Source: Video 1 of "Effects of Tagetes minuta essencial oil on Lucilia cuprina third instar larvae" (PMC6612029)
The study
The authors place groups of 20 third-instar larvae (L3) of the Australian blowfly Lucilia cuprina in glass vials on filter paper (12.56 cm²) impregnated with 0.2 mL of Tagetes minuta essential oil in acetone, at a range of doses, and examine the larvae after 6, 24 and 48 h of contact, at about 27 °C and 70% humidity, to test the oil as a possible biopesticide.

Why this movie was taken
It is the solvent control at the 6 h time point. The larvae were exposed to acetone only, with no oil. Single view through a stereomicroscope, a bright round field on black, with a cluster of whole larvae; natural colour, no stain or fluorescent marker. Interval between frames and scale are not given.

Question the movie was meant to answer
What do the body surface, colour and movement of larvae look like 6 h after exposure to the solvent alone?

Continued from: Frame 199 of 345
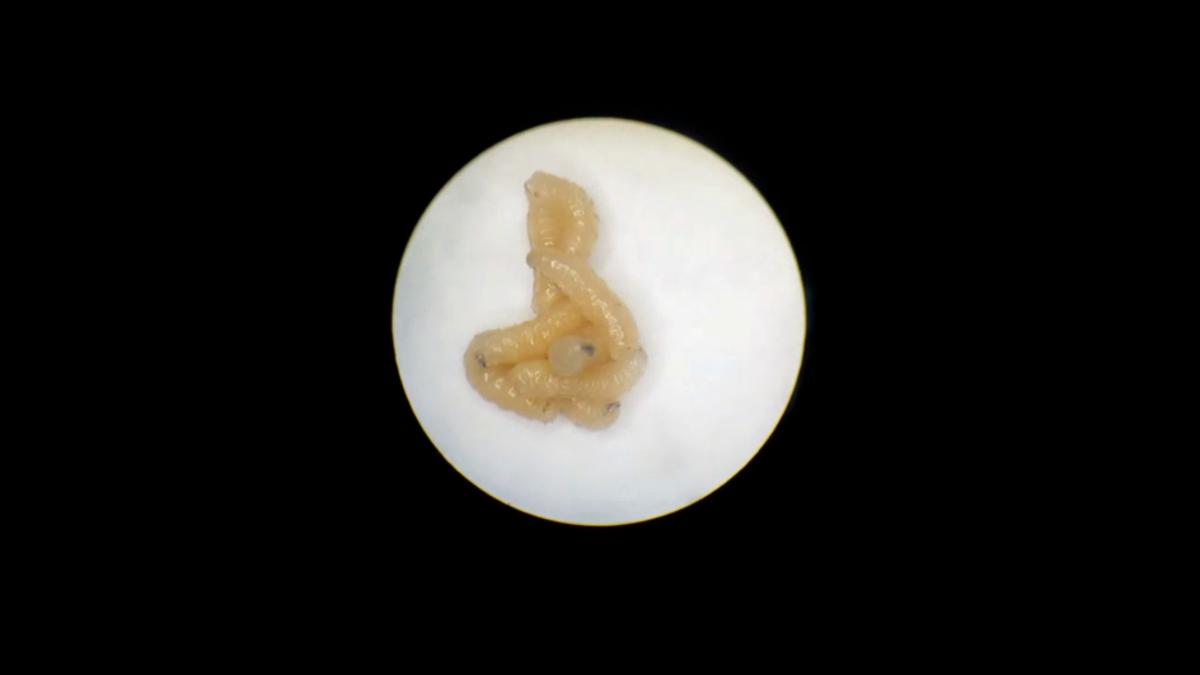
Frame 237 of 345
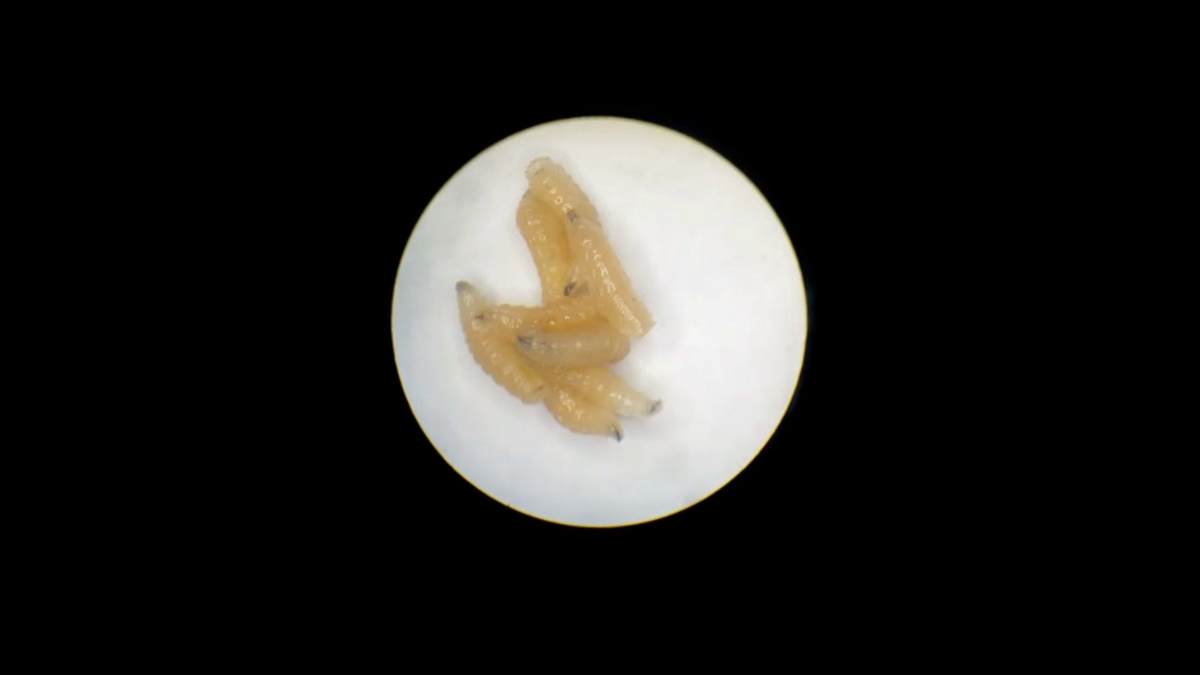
The larvae keep searching, and the lowest one ends a long pause. Its blunt end, nearly still since it drew its mouthparts in, narrows late in the interval and pushes out a dark, hooked tip. Little movement alone therefore does not identify a rear end. The two small brown dots on the uppermost larva's rounded end, seen as it straightens, are good spiracle candidates: they are paler and smaller than mouthparts.

The edge larva frees its tucked head and reaches outward, then upward, so the tuck was brief. The middle larva extends, blunts, swings back to the opposite side, then turns and extends again, suggesting the flank muscles alternate repeatedly. The yellow-patched larva lengthens, shortens and re-extends. A dark-marked head comes back into view between the upper bodies, probably from a buried neighbour.

A head can rest for about 100 frames and then resume, so a motionless larva need not be paralysed, which matters when judging oil-treated ones. No darkening spreads across the cuticle.

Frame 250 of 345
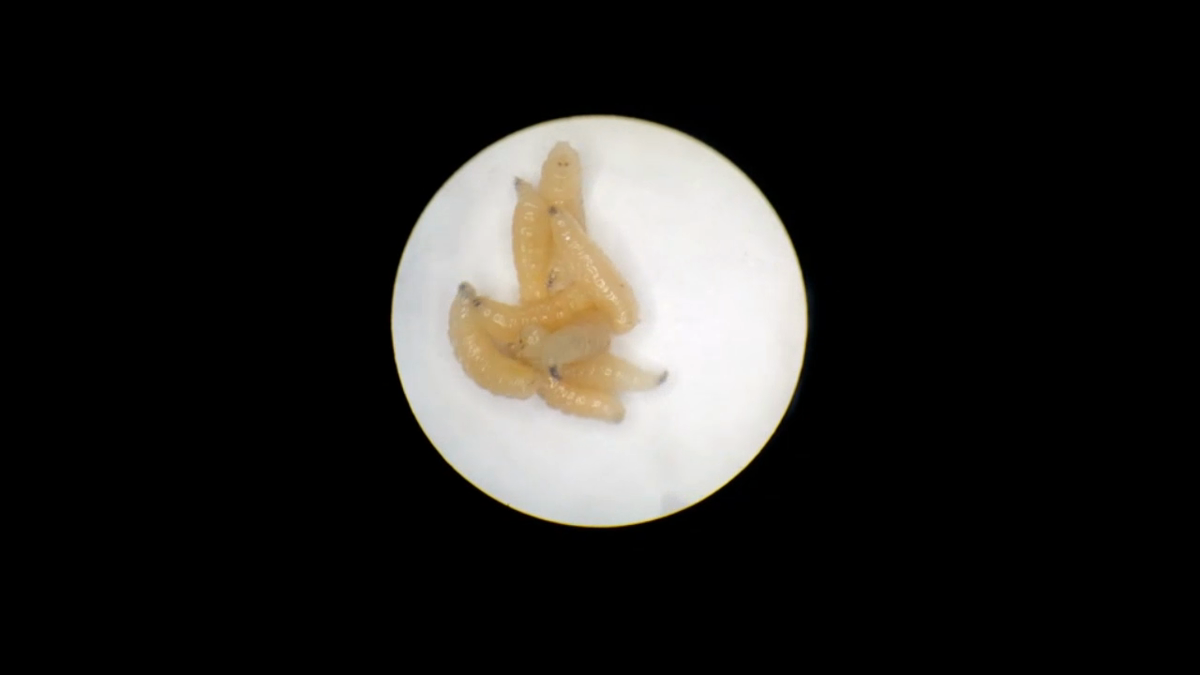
The larvae are redirecting their mouthparts, and the middle one again turns without a full withdrawal. Its dark tip stays out while its front swings downward and hooks over its neighbours, bending the clear front segments sharply; probably muscles on one flank shorten while haemolymph pressure keeps the head everted. Its earlier sweep toward the cluster's edge was also made with the mouthparts out, so the retract, reorient, extend sequence is one option rather than a fixed order.

As it turns, it uncovers a blunt neighbour with small brown marks, possibly spiracles. The two dots on the uppermost larva's rounded end keep their close spacing and do not retract, which strengthens that identification.

The blunt larva beside the uppermost one pushes out a dark tip and narrows, so that end is a head too. The edge larva extends, then shortens again, while the lowest larva, only recently active, draws its hooks back in. Heads continue to alternate between hidden and everted, with no visible motor failure or spreading darkening.

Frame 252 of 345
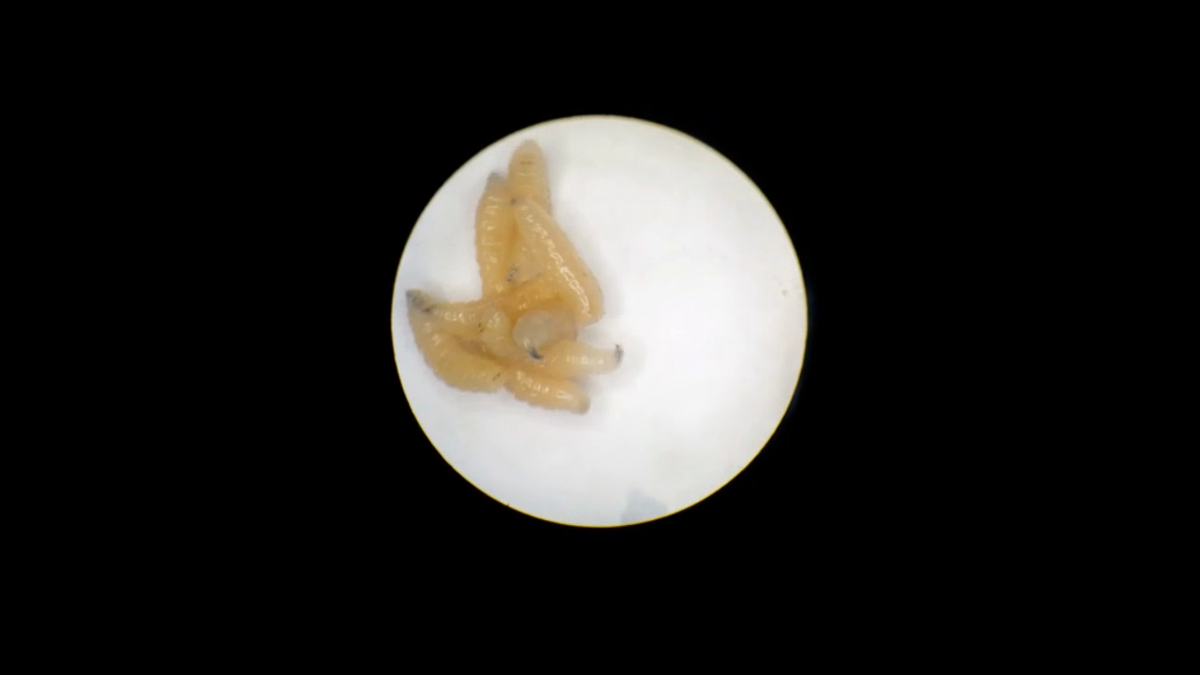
The larvae keep probing while the whole group is displaced. A mark on the substrate shifts the same way, so the preparation or view probably moved, and this is not crawling. Against that shared shift, the middle larva shortens its clear front into a rounder bulb yet leaves its dark hook out, turned further across the neighbour below. A contracted front therefore need not mean withdrawn mouthparts: muscle can probably shorten the front segments while haemolymph pressure, or muscles of the mouth-hook apparatus, keep the tip exposed.

The edge larva extends outward into a sharper taper, while the larva beside the uppermost one draws in its tip and broadens. The yellow-patched larva bends its narrow tip upward, while the lowest larva stays blunt with its hooks in. The spiracle-like dots on the uppermost larva keep their spacing, and the brown marks on the blunt neighbour remain visible. The jolt may have prompted some of these movements, but they differ between larvae, and the cuticle shows no new darkening.

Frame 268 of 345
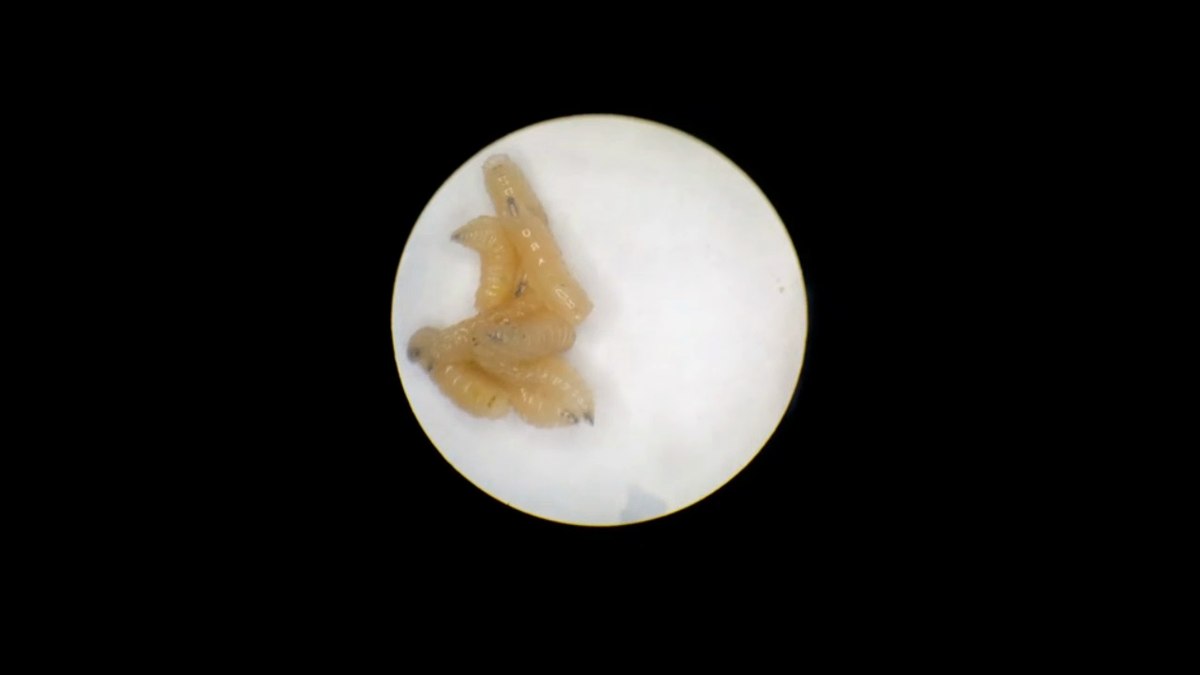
The larvae are now moving under their own power: the substrate marks barely shift, yet several bodies redirect at once. The middle larva holds its hook out briefly, then swings its clear front toward the edge larva and lays it along the pile. The dark mouthparts then show through the front wall, so it probably withdraws them during or just after the turn. Its front passes close to the paired brown dots on the blunt neighbour, which keep their spacing, further supporting spiracles.

The larva beside the uppermost one bends sharply outward into a C, probably by shortening one flank. The one lying across the others pushes its head onto the uppermost larva's back, its mouthpart rods clearly visible. The lowest larva everts its dark tip as its neighbour swings down beside it, perhaps prompted by contact. At the cluster's edge an outstretched taper collapses into a clear bulb and turns downward; two heads overlap there, so earlier edge-larva movements may mix both. Motor control and cuticle remain intact.

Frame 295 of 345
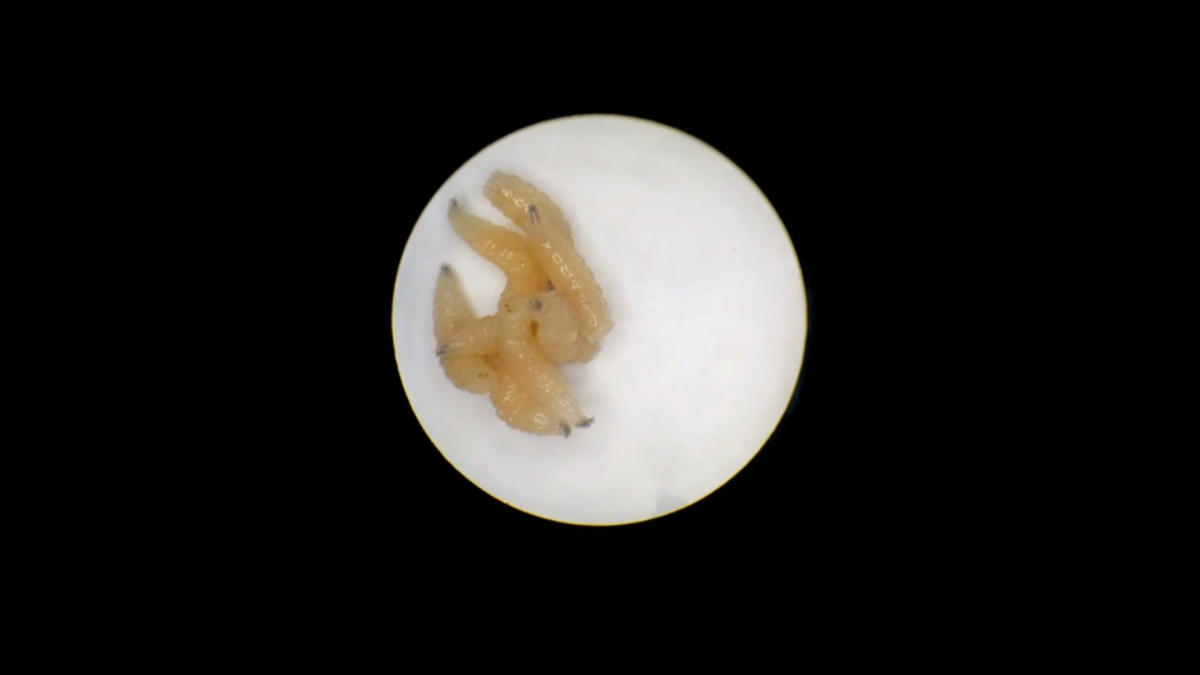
One larva now shows its whole axis, which settles which end is which. The yellow-patched larva, whose rear is the blunt end beside the middle larva, shortens into a stout, rounded body, then lengthens as its dark hooks push out at the lower end of the pile, while the paired brown dots sit at its opposite end with steady spacing. Dots at the rear and hooks at the front fit posterior spiracles and mouthparts. A similar pair marks the blunt rear of the edge larva, whose body is folded so that its head stands up nearby.

The middle larva turns its head up, meets a buried neighbour's head, withdraws, re-extends and ends as a clear bulb. The larva bent into a C curls further before straightening and swinging the other way, probably as contraction shifts between flanks. At the edge, the overlapping heads separate: the edge larva's stays in a long taper while its crosswise neighbour's withdraws and re-emerges.

The late displacement shared with the substrate is not crawling. A new orange-brown spot lies in the crease between two bodies, probably a shaded gap, so it is not evidence of cuticle damage.

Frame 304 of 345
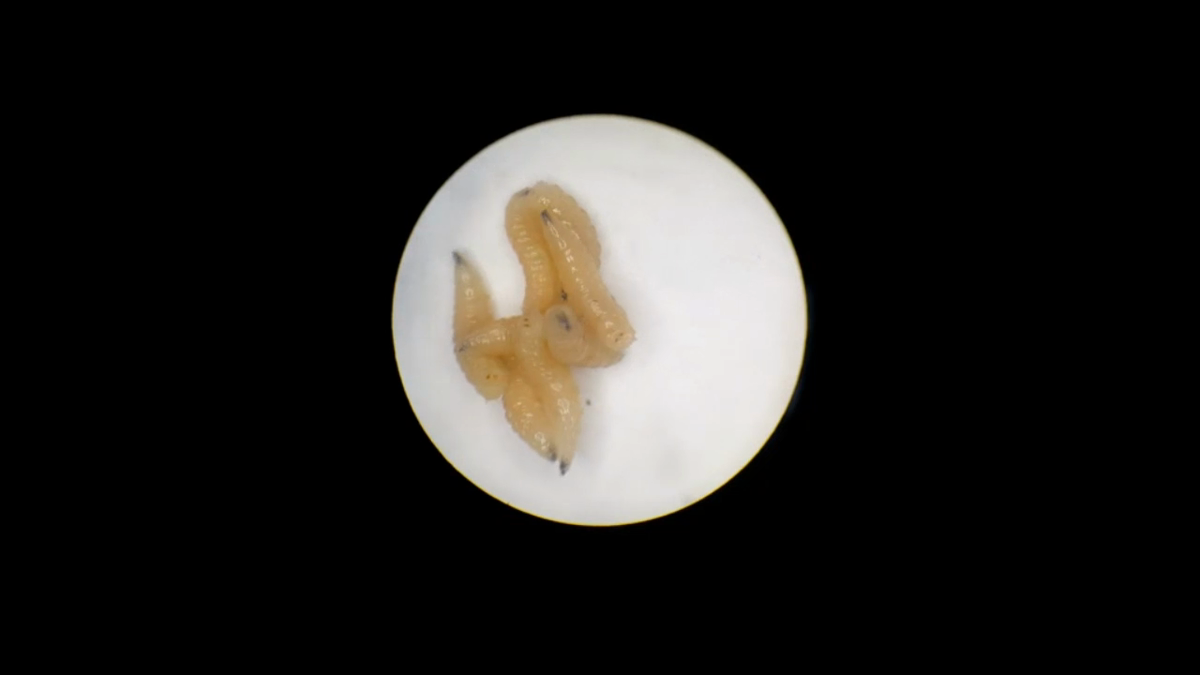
The larvae keep aiming their heads separately. The larva that had been bent into a C swings its front up to the uppermost larva's end, where it broadens and its dark tip shows less. Contact may have prompted that shortening, probably a pull on the head by its retractor muscles.

The middle larva turns its clear bulb upright and then toward the viewer. Its mouthparts first show as a blurred dot, then as dark, elongated rods inside the wall, so the change probably comes partly from viewing angle as well as muscle pull. The orange-brown spot beside it shrinks and vanishes as the bulb moves, supporting a shaded gap between bodies.

At the edge, one head narrows and everts its tip while its neighbour draws its hooks in. The larva with rods at its front now shows paired brown dots at its opposite end, a second whole axis matching mouthparts and spiracles. The group's overall drift is partly shared with the substrate. Reversible head control persists, without spreading darkening.

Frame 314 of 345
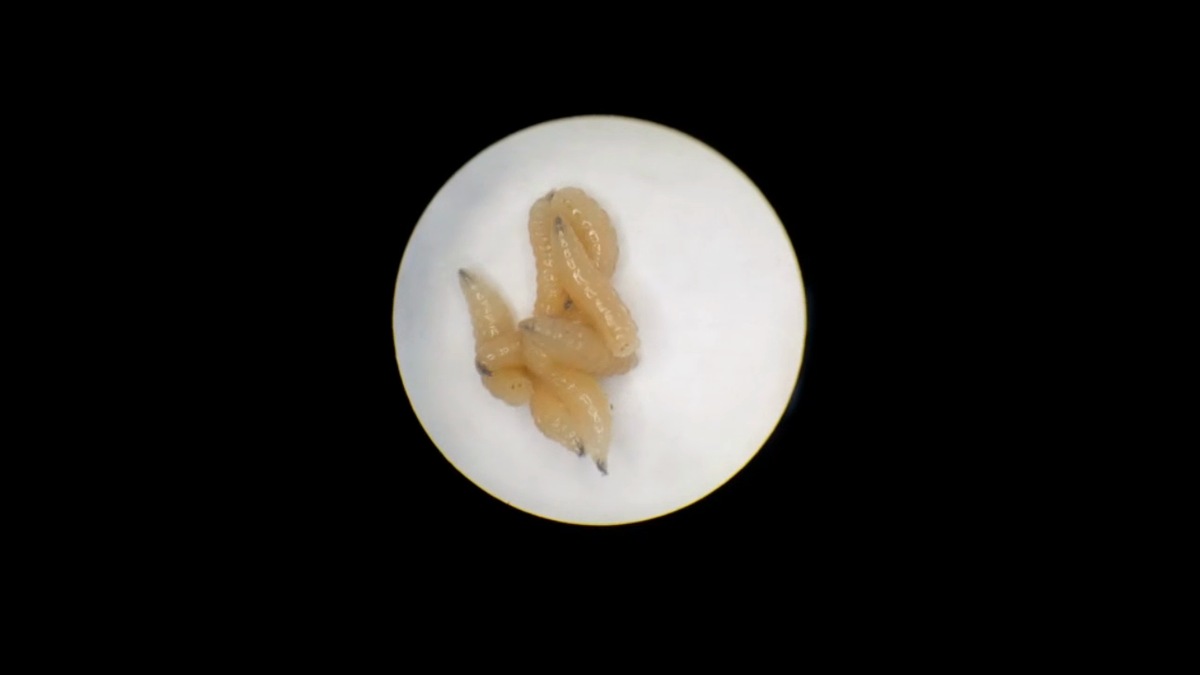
The larvae keep control of hook exposure and body bending separately. At the cluster's edge, the larva lying crosswise first pushes its hooks straight outward, then curls its front down around a neighbour's blunt rear without pulling them back in. Haemolymph pressure probably holds the head everted while muscles on one flank shorten. The middle larva and the one that bent into a C also turned with their mouthparts out, so this is a common option rather than one larva's habit.

The middle larva takes the other route: its clear bulb tips over toward the edge with the dark rods still inside, then narrows and pushes out a small tip, covering the spiracles of the larva beneath.

Two larvae not visibly touching, the upright one at the edge and the one lying across the others, both blunt and re-extend at about the same time. Direct contact between them cannot readily explain this; a shared disturbance, contact passed through bodies between them, or chance could. The substrate mark shifts with the group, so the overall displacement is not crawling. The cuticle shows no new darkening.

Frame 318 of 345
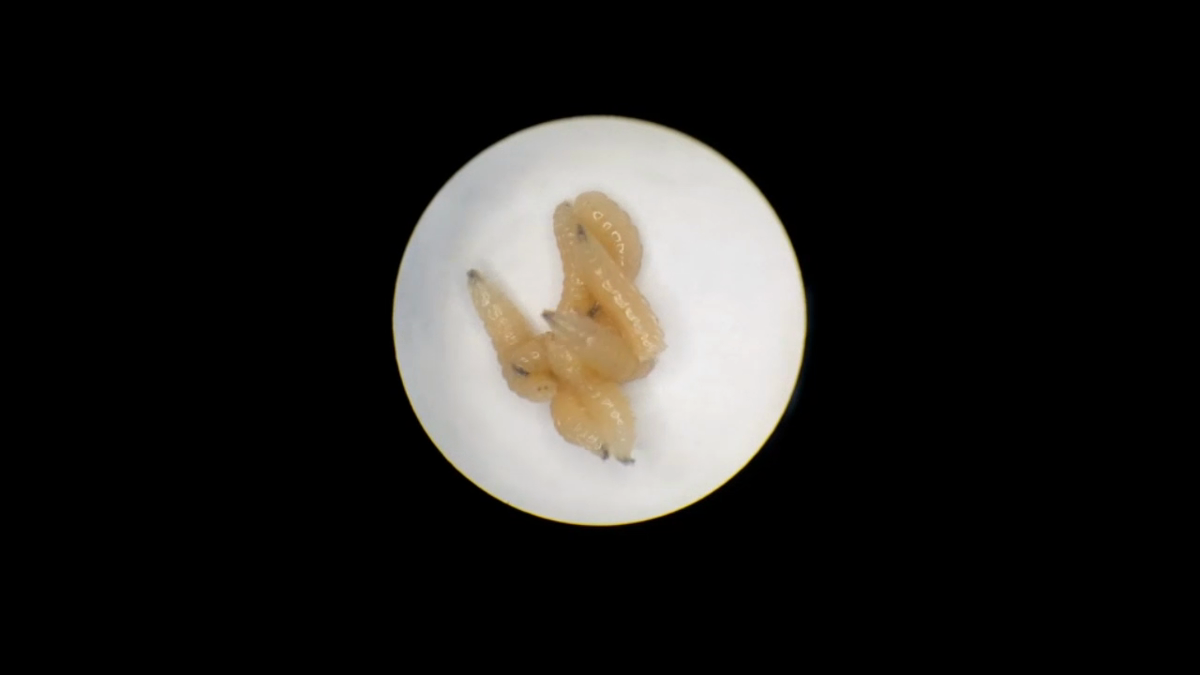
The larvae keep re-aiming their heads, and the one lying across the others now changes at both ends. Its front broadens and its hooks draw back slightly, so the paired rods show through the clear wall as a dark V. At the same time its blunt rear turns ragged and its two spiracle dots pass out of view. The rear probably rolled away, or muscles puckered the tissue around the spiracles, as blowfly larvae generally can. Missing dots therefore do not rule out a rear end.

The middle larva narrows and lifts its dark tip further out, probably as haemolymph pressure everts the head. The crosswise larva slides its exposed hooks further over its neighbour's rear, near the spiracles, while the upright larva beside it thickens its tip and leans outward. The yellow-patched larva, whose head now reaches lowest, shortens and turns its hooks sideways, while the head beside it keeps its direction.

The substrate mark shifts with the group until it is lost beside a body, so most displacement is not crawling. Motor control persists without new darkening.

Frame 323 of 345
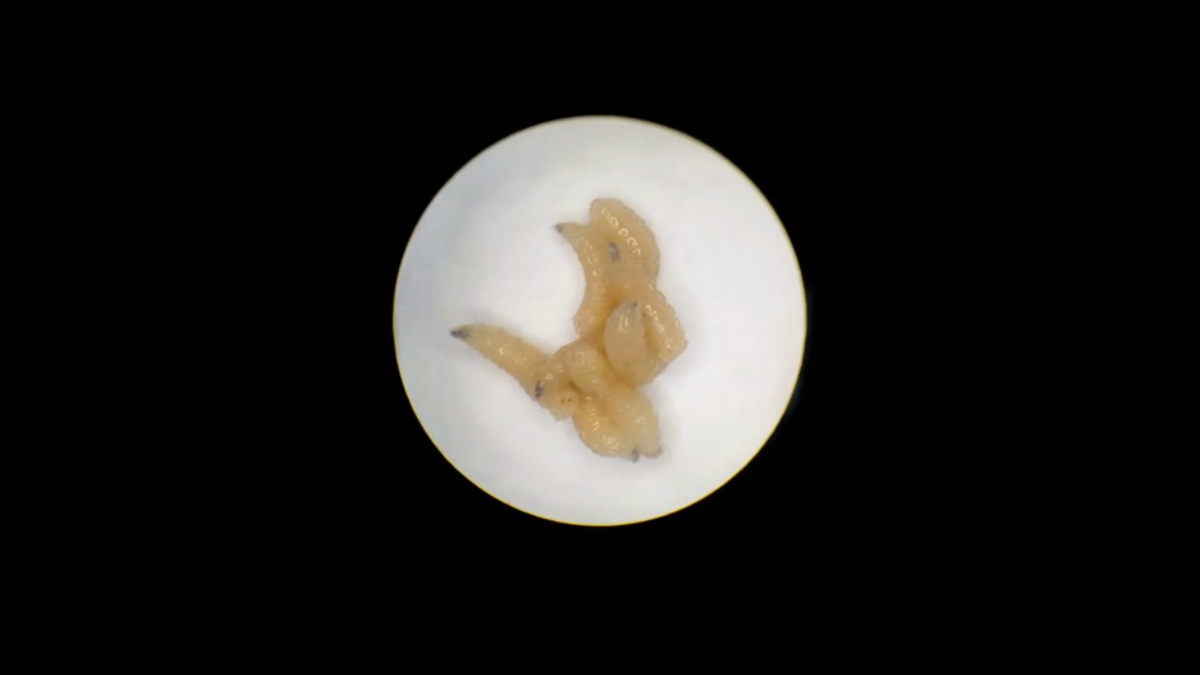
The larvae are still casting, and the middle one again turns through a contraction. It blunts, pulling its tip in while its front lies over the buried neighbour's head, then swings upright and points a small dark tip the opposite way. Retractor muscles probably swell the clear front before flank muscles re-aim it; contact may have prompted this.

The upright edge larva swings its front outward and lengthens into a long taper, even as the group drifts the other way, so this is its own movement. The larva beside the uppermost one narrows and everts its dark tip. The larva across the others broadens at the front, its mouthparts now dark rods seen inside the wall.

Its rear stays ragged, and small points also fringe the rear carrying two spiracle dots. This fits the fleshy papillae around blowfly spiracles seen in profile, a better reading than my puckering. The cuticle shows no new darkening.

